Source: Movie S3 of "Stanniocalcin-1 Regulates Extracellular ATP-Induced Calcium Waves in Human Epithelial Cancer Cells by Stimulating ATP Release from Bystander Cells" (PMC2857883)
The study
The authors mechanically injure cultured human epithelial cell monolayers, image intracellular calcium live, and test what STC1, a secreted protein, and extracellular ATP have to do with the cells' response. Most experiments use A549 lung cancer cells.

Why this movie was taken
It repeats the scratch experiment in a second cell type, the human prostate cancer line PC3, with no STC1 addition mentioned; a separate movie shows PC3 cells given STC1. Cells are loaded with Fluo-4, a dye that enters cells and fluoresces when it binds calcium (green, brighter when calcium rises). During filming a linear scratch is made by hand with a bent pipette tip. Single panel, widefield fluorescence at 37°C. Images were collected at 2 frames per second, so 126 frames would cover about 63 s if none were dropped; playback is 10 times real speed. The caption gives 40× magnification, the methods a 4× objective. No scale bar or printed clock is seen in the two frames supplied.

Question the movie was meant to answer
Does calcium change in PC3 cells after a scratch, and if so where and when?

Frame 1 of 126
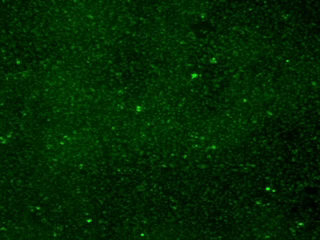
The PC3 cells are at or near calcium rest in an apparently unwounded sheet: Fluo-4 is dim across nearly the whole monolayer, and no linear, cell-free track crosses it. The cells appear only as fine speckle, which fits the 4× objective better than 40×, so this is a view of a large population.

In epithelial cells generally, pumps in the plasma membrane and endoplasmic reticulum hold cytosolic calcium near 100 nM, thousands of times below the level outside, so opening channels in either membrane can raise it within seconds. The scratch will tear some cells, letting calcium flood in and ATP leak out. In many epithelia, that ATP binds P2 receptors on intact neighbours; P2Y types act through IP3 to release stored calcium, while P2X types admit it from outside. Stretch and gap junctions can also contribute, and this movie alone may not separate these routes. The experiment asks whether PC3 cells respond, and how far from the wound.

A few scattered cells or small clusters are already bright. They are probably rounded, damaged or heavily loaded with dye, though spontaneous calcium activity is possible; one frame cannot distinguish these. Small dark patches could be gaps in the sheet or thin, flat cells holding little dye; one contains a pair of faint spots. The broad unevenness may reflect illumination or loading, so each region's own baseline matters.

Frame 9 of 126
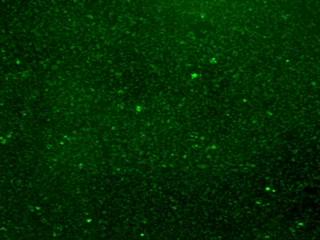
The PC3 cells are still at calcium rest about 4 s in, and no cell-free track has opened in the sheet. The one change is a diffuse glow at one edge of the field, which appears within a second and is already weaker half a second later. It is probably the pipette tip arriving and scattering or emitting light out of focus, since it also fills a dark patch in the sheet, has no cell outlines and leaves cells farther off unchanged. A calcium rise in the monolayer should instead brighten individual cells, and clearing it usually takes many seconds as pumps return calcium to stores and the outside. A small response hidden under the haze cannot be excluded.

The scattered bright cells keep the same brightness throughout, which makes brief spontaneous calcium spikes less likely and favours damaged, rounded or heavily loaded cells. This interval therefore serves as the baseline, with no sign yet that cells have been torn or that ATP is signalling to neighbours.

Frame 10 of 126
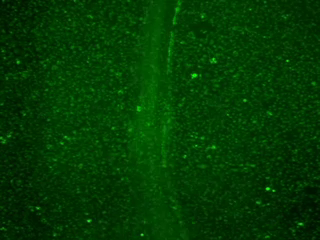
The PC3 sheet is now being wounded: within about half a second, at roughly 4.5 s, the tip has crossed it and a continuous band of the cell speckle is smeared or lost. The diffuse glow in the band has no cell outlines, so it is probably the moving tip and out-of-focus light, perhaps with Fluo-4 spilling from torn cells; dye meeting millimolar calcium in the medium would fluoresce strongly before diluting.

The broken bright line along one side of the track could be torn or peeled cells flooding with calcium, or simply a folded sheet edge or light from the tip.

Intact cells on either side show no clear calcium rise beyond a mild general haze, and the scattered bright cells outside the track persist. That is expected this early: ATP would diffuse only about a cell width or two in half a second, and P2Y–IP3 release typically needs a further lag. This frame sets time zero for any response.

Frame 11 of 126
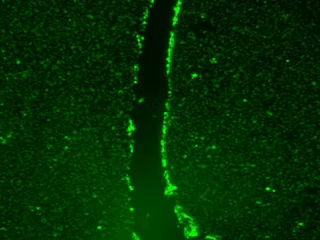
The wound is now open, and the PC3 cells along its margins are the first to show high calcium. Within half a second the track has become cell-free, and Fluo-4 lights a rim only about one or two cells deep, nearly continuous along one margin and patchy along the other. So abrupt a rise, confined to the cut, fits calcium flooding through torn membranes or stretch-opened channels; ATP reaching the first row could add to it. Where the rim thickens into clumps and strands, peeled, piled-up cells probably add to the brightness.

The bright line in the previous frame lies along this same margin, so it was probably injured edge cells beginning to fill with calcium. The glow in the track has largely gone, favouring tip light over spilled dye; the remaining haze at one end is probably the departing tip.

Behind the rim, cells remain near baseline, so no calcium response has visibly spread into the sheet yet.

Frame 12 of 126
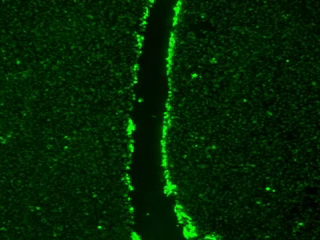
The calcium rise is strengthening and filling in along both wound margins, about 1 s after the cut. On the patchier margin, more edge cells light up between those already bright. On the other, the Fluo-4 rim brightens and gains a few cells just behind it, so it is now roughly two or three cells deep in places. The haze faded over the same half second, so this gain is a real calcium increase.

Edge cells joining after the tip has passed suggests that calcium is still entering through slow leaks or stretch-opened channels, or that a signal is reaching them. ATP could have diffused a few tens of micrometres by now, enough to reach the first rows and begin P2 receptor signalling, but gap junctions would give a similar pattern.

Deeper cells show no calcium rise. They look dimmer than before the scratch, by up to about a quarter, but cells stand out from their surroundings almost as much as before, so the sheet has mainly lost diffuse light rather than calcium. Rises from here are best judged against this new level. The track is now dark, which supports the tip as the haze's source and leaves little sign of lingering spilled dye.

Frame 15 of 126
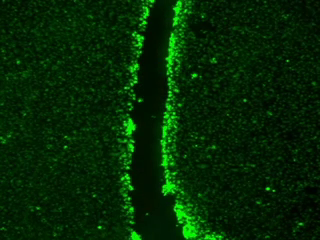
The calcium rise is now spreading into the PC3 sheet: by about 2.5 s after the cut, cells several rows behind both margins have switched from baseline to bright Fluo-4. The spread is small at first, then clearer from about 2 s. It reaches roughly four to six cells on the side with the continuous rim, fewer on the other, and is broadest beside the clumped, probably most damaged, edge.

These later cells lie beyond the torn row and brighten after a delay, so direct membrane leak is unlikely to explain them, and instantaneous stretch fits poorly. A travelling signal is more likely, probably ATP from broken cells acting on P2 receptors, perhaps carried partly by fluid the tip stirred. Bright and dim cells are intermixed, suggesting uneven sensitivity or timing; gap-junction relay remains possible.

Rim cells stay bright, so calcium clearance is not yet evident, and distant cells remain at baseline.

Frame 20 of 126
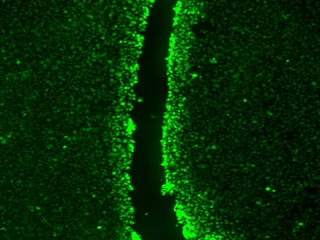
The PC3 calcium wave keeps advancing into intact sheet on both sides. By about 5 s after the cut the strongly lit Fluo-4 band is half again to nearly twice as deep as at 2.5 s: about five or six cells along most of both margins, and nine or ten beside the clumped edge. The side that had responded weakly is catching up, so that margin was probably delayed rather than unresponsive. Beyond its bright band, cells ten or more rows out have also begun a faint, broad rise.

A front moving at about one cell per second suits a diffusing messenger such as ATP triggering P2Y–IP3 release. Simple diffusion could reach this far if torn cells left a concentrated source and receptors are sensitive; stirring or ATP re-release by responding cells might help, particularly where the faint rise runs ahead of the front. The ragged front, with dim cells among bright ones, suggests uneven thresholds, but does not exclude gap-junction relay.

Most rim cells remain bright, so calcium release or entry still outweighs clearance there. Distant cells on the faster-starting side stay at baseline, and the track has not closed.

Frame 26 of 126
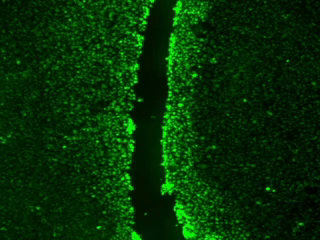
The PC3 calcium response is spreading fastest on the side that was slow to start, which has now overtaken the other margin by about 8 s after the cut. There, cells perhaps twenty or more rows from the wound are brightening with Fluo-4, most widely along one stretch, and the rise is graded with no sharp front. The opposite band gains only a few rows, except beside the clumped edge, where it fans out further.

That distance and unevenness strain the simple, symmetrical diffusion I considered earlier. Fluid set moving by the tip probably carries ATP preferentially across one side, so scattered cells cross their P2 receptor thresholds almost together. ATP re-release could extend the wave, but would not by itself explain the asymmetry unless cell sensitivity or density differs. Gap-junction relay alone fits this broad, patchy recruitment less well.

Rim cells remain bright, so recovery is not yet obvious, and the farthest cells are still near baseline.

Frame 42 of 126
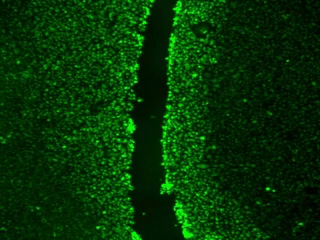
The calcium wave is still recruiting PC3 cells by about 16 s after the cut, but it is slowing on the sharper-fronted side. There it took about 8 s to cross the first eight or so rows, then added only two or three in the next 8 s. From 2.5 to 16 s its distance grew roughly with the square root of time, as expected for a messenger diffusing and diluting from the wound, probably ATP; strong ATP re-release should hold the speed steadier.

The dark patch on this side is probably occupied by one or more thin, flat cells: Fluo-4 rose at its wound-facing end first, reached its middle and a nucleus-like pair of spots within about 3 s, and its far end more weakly several seconds later. This looks like calcium crossing a large cell, though out-of-focus light cannot be excluded. Cells beyond it lit up at about the same time as others equally far from the wound. Because the patch is not clearly cell-free, this does not separate an extracellular signal from relay.

On the opposite side, Fluo-4 fills in among cells already responding and extends farther along the broad stretch, nearly to the field's edge. This still suggests uneven ATP delivery by fluid flow. The rim along the sharper-fronted side is slightly dimmer, perhaps an early sign of pumps clearing calcium, but no band of recovered cells follows the front. Distant cells there remain near baseline.

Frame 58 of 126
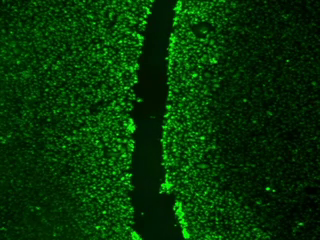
The PC3 calcium wave is nearing its limit on the sharper-fronted side while cells nearest the wound start to recover, about 24 s after the cut. The front there gains only one or two rows in 8 s, down from two or three in the previous 8 s. This continued slowing fits ATP diluting, and perhaps being broken down by ecto-nucleotidases, until it falls below the P2 receptor threshold. Opposite, recruitment goes on: new Fluo-4 rises appear along the stretch that had lagged and among cells at the field's edge beyond the broad stretch, so the response there is becoming more even and may reach past the view.

The rims are dimming and thinning, most clearly beside the clumped edge, so in those cells calcium removal by pumps now probably exceeds release and entry. Receptor desensitisation or emptying stores could contribute; in torn cells, dye loss could look the same. The clumps themselves stay bright, as expected of badly damaged cells. Most cells behind the rims remain elevated, suggesting lingering ATP or store-operated calcium entry, and distant cells on the sharper-fronted side stay near baseline.

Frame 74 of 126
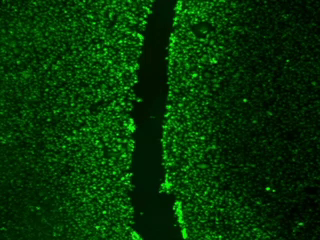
The PC3 sheet is balanced between calcium spread and slow recovery, about 32 s after the cut. On the sharper-fronted side the front gains at most a row or two in 8 s and its edge becomes more graded, as expected if ATP there now hovers near the P2 receptor threshold. Opposite, the wave is still recruiting: among cells more than about twenty rows out, the share with clearly raised Fluo-4 has grown from about half to two-thirds, and the stretch that had lagged keeps filling in.

Cells in the first several rows keep dimming gradually, making the rims less distinct from the sheet behind. Isolated bright cells far from the wound hold their brightness, so bleaching is unlikely to explain this; pumps are probably outpacing release and entry. Even the clumps are now slightly dimmer and thinner, perhaps from dye loss through torn membranes or partial resealing.

Most responding cells nevertheless remain above baseline, so recovery is much slower than the rise. Lingering ATP or store-operated entry could sustain it, but this movie cannot tell which. The wound has not narrowed, as cell migration takes hours.

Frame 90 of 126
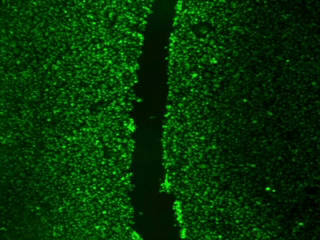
The two sides of the PC3 sheet now behave differently, about 40 s after the cut: the sharper-fronted side is in slow recovery with its calcium wave stalled, while the slow-starting side is still recruiting cells. On the first, the Fluo-4 boundary gains no clear new row in 8 s and only blurs a little more. On the other, cells along the stretch that lagged brighten clearly, and the strongly lit band there deepens by two or three rows. So cells far from the wound are probably still crossing the P2 receptor threshold as ATP spreads and levels out, while those nearer the source have passed their peak.

Near both margins the gradual dimming continues, faster on the sharper-fronted side, without oscillations or a second wave. This suggests that release is waning and pumps are slowly gaining, although most responders remain above their starting level. Residual ATP or store-operated entry could still be holding calcium up.

The clumped edge cells keep thinning and dimming, now breaking into separate bright spots. Dye loss from torn cells is likely, but partial resealing or slight retraction would look similar.

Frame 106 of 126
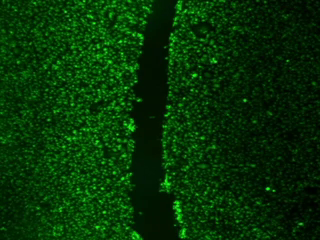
Recovery now dominates one side of the PC3 sheet while the calcium response is still extending on the other, about 48 s after the cut. On the sharper-fronted side, Fluo-4 declines gradually through the depth of the band, not just at the rim, so its outer boundary is melting into the resting sheet. The isolated bright cells and resting sheet beyond it hold steady, which again argues against bleaching and favours pumps outpacing release and entry as ATP dilutes or is broken down.

On the opposite side only cells nearer the wound dim, and less. Farther out, Fluo-4 is still rising and the strongly lit band in the stretch that lagged deepens by another two or three rows in 8 s. These deeper cells were reached later, so they are at an earlier stage of the response; a larger ATP dose carried there by flow could also prolong signalling.

The clumped edge cells remain among the brightest, consistent with lasting injury. Most responders have still not returned to baseline, and no second wave or synchronised oscillation appears.

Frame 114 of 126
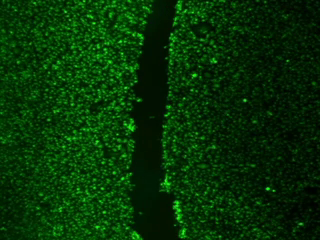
The PC3 sheet changes little over these 4 s, about 52 s after the cut, but the two sides still move in opposite directions. On the sharper-fronted side, Fluo-4 across the responding band falls by another few per cent, with no cell row dropping out sharply. Opposite, cells near the wound dim slightly while the farthest cells gain a few per cent. Near the wound, pumps are probably removing calcium only a little faster than residual ATP signalling or store-operated entry supplies it; far from it on the slow-starting side, supply still wins.

The clumped edge cells keep their shape and brightness, so their earlier thinning has nearly stopped. Those still bright probably retain dye and high calcium, though whether they have resealed cannot be told.

Bleaching is a poor explanation for the decline: resting cells beyond the wave, which are far from detector saturation, have held their brightness, and cells under the same illumination are brightening on one side while others dim.

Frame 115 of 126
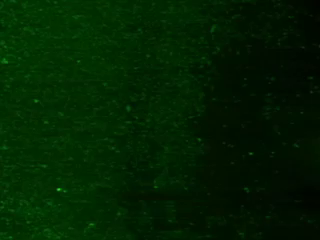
The PC3 cells have not suddenly cleared their calcium, and the wound has not closed: the view has moved along the sheet, away from the cut and into the sharper-fronted side. Several isolated bright cells from that side, including a close pair, reappear in the same arrangement, displaced by about two-thirds of the field. The wound and most of the responding band are now out of view. Pumps could not return so many cells to rest in half a second, nor could migrating cells fill the gap.

Most of the sheet now in view is farther from the wound than any cells seen before on this side. Only a sparse scatter of brighter cells stands out, which fits a population that ATP has not raised above its P2 receptor threshold. However, motion blur hides weak Fluo-4 signals, and uneven illumination could produce the broad gradient, so calcium here cannot yet be judged. A sharp view would test whether the wave really stopped short of these cells.

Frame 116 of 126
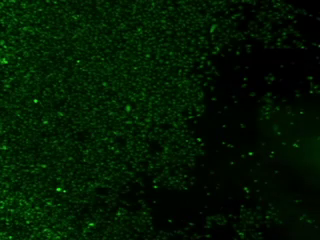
The PC3 sheet beyond the wave's reach looks mostly at or near calcium rest now that the view has stopped and sharpened. Dim, fairly even Fluo-4 speckle fills most of it, with no bright front. The brighter cells nearest the wound, mainly in one patch, are probably the fringe of the responding band. This supports a signal, probably ATP, that fell below the P2 receptor threshold with distance, although these distant cells have no pre-scratch baseline and a small or earlier rise could be missed.

Farther out, the sheet gives way to scattered cells and small islands, so the broad gradient I put down to uneven illumination is largely a drop in cell cover. It is probably a poorly seeded or detached edge, though compression may have erased some faint cells. The isolated bright cells kept their positions and only became crisper, so they are not new calcium responses; they are probably rounded or heavily loaded.

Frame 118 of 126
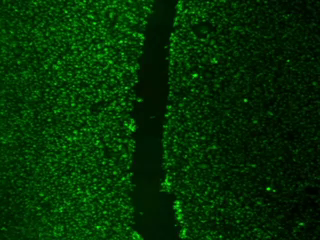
The PC3 cells around the wound still hold raised calcium about 54 s after the cut. The sheet's apparent switch from resting to bright is only the view returning to the scratch, and the distant cells did not change while they stayed in view. The cut is still cell-free and bordered by the same clumped edge cells, so no new wave or injury occurred during the detour.

Fluo-4 stays high across the slow-starting side and fades with distance on the other, which fits a signal, probably ATP, that weakened on its way outward, with recovery still incomplete.

Cells around the close bright pair appear in both views. Their Fluo-4 looks about 15% dimmer here than it did near the opposite edge of the field, and it was equally dim here before the detour. So illumination weakens toward this edge, and the two sides' difference in brightness is not purely biological. The timing of each region's rise from its own baseline remains the stronger evidence for a spreading wave.

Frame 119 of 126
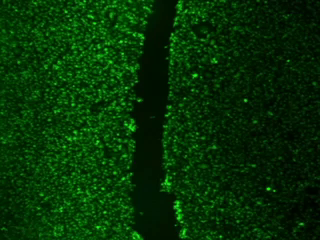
The PC3 cells hold their raised calcium unchanged over this half second, about 54.5 s after the cut. Neither margin gains or loses Fluo-4 beyond flicker, the same edge clumps stay bright, and no row of cells joins or drops out. That is expected, since recovery here has taken tens of seconds, with pumps only slightly outpacing residual release or entry.

The steadiness adds one thing. Moving the view and returning could have jolted the medium and redistributed ATP, yet no fresh rise has started among the responders or the dimmer cells beyond them. Either little usable ATP remains, the P2 receptors are partly desensitised, or the movement stirred the fluid too little to matter. A response delayed by a second or two, as the first one was deeper in the sheet, cannot yet be excluded.

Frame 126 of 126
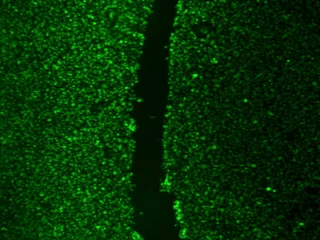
The PC3 cells end the movie with calcium above rest in much of the sheet, about 58 s after the cut, and recovery far from complete. Over these 3.5 s, Fluo-4 falls a few per cent on the sharper-fronted side, where about two-thirds of the rise has now been lost. On the slow-starting side cells near the wound dim less, and the farthest cells are still creeping up. No abrupt new rise followed the return of the view, so the second or two of lag I left open has passed without a response. Lost ATP, desensitised P2 receptors or too little stirring all remain possible reasons.

The movie therefore answers its question: calcium rises at the torn margins within about half a second, spreads many rows into intact sheet over tens of seconds, then declines slowly, first near the wound, while on one side it is still spreading outward when filming stops. The delay, slowing and uneven reach favour a diffusible signal, probably ATP, but nothing here blocks ATP or its receptors. The still-open wound shows this signalling precedes any visible closure.

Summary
PC3 cells at rest keep cytosolic calcium low by pumping it out or into stores, and for the first 4 s Fluo-4 was dim across the sheet. The scratch came at about 4.5 s. Within half a second, cells along the cut brightened, probably from calcium entering through torn membranes or stretch-opened channels. By 7 s, intact cells several rows back were responding. The wave then spread on both sides. One side started slowly but overtook the other by about 12.5 s. On the faster-starting side, the front advanced roughly with the square root of time until about 20 s and had nearly stalled by about 35 s, leaving distant cells near rest. This fits a diffusing messenger, probably ATP leaking from broken cells, that triggers P2 receptors and calcium release until it becomes too dilute. Cells nearest the wound were dimming by 28.5 s, as pumps probably began to win. By 62.5 s the faster-starting side had lost about two-thirds of its rise, while the other side had lost little and its farthest cells were still brightening. The wound remained open.

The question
Yes, calcium changes in PC3 cells after a scratch, and the movie shows clearly where and when. Frames 1 and 9 show rest, frame 11 the first rise at the margins, and frames 15–58 the spread through many rows. From about frame 58 to frame 126 the two sides diverge: slow, incomplete decline on one, continued outward recruitment with little decline on the other. The full extent is unknown: the response reaches the field's edge on one side, and cells seen only during the brief stage move (frames 115–116) have no earlier baseline. Fluo-4 brightness gives no absolute concentration; the sheet also lost diffuse light at the scratch, so rises are best measured from just after it. Nothing here identifies the messenger or tests STC1, and this is one scratch without replicates. In scratched breast cancer cells, destroying ATP or blocking P2Y2 receptors stopped the spread but not the rise at the edge [PMC5982755].

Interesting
The slow-starting side ended with the broader and longer response. Flow from the tip may have carried ATP that way, or cells may differ in sensitivity. In the separate movie of STC1-treated PC3 cells, one side's band is also much deeper, so such asymmetry is not unique to this scratch. The asymmetry in timing is clear, its cause a guess. Reversing the scratch direction, tracking beads, or scratching under constant flow would test it.

A dark patch that looked like a gap in the sheet probably holds one or more thin, flat cells: Fluo-4 rose at its wound-facing end at about 11.5 s, then across it, and a pair of spots already faintly visible in it brightened by about 16.5 s. Out-of-focus light is a less likely explanation. Cells beyond it responded about when others at that distance did, so the patch cannot separate an extracellular signal from relay. Apyrase, P2 antagonists or gap-junction blockers, with truly cell-free gaps patterned across the whole path, would do so.

Calcium stayed raised for tens of seconds without visible synchronised oscillations. Lingering ATP or store-operated entry could sustain it. The persistence is fairly sure, though single-cell oscillations could be missed at this resolution. Removing external calcium, blocking Orai channels or adding apyrase after the peak, with higher-magnification ratiometric imaging, would test this.

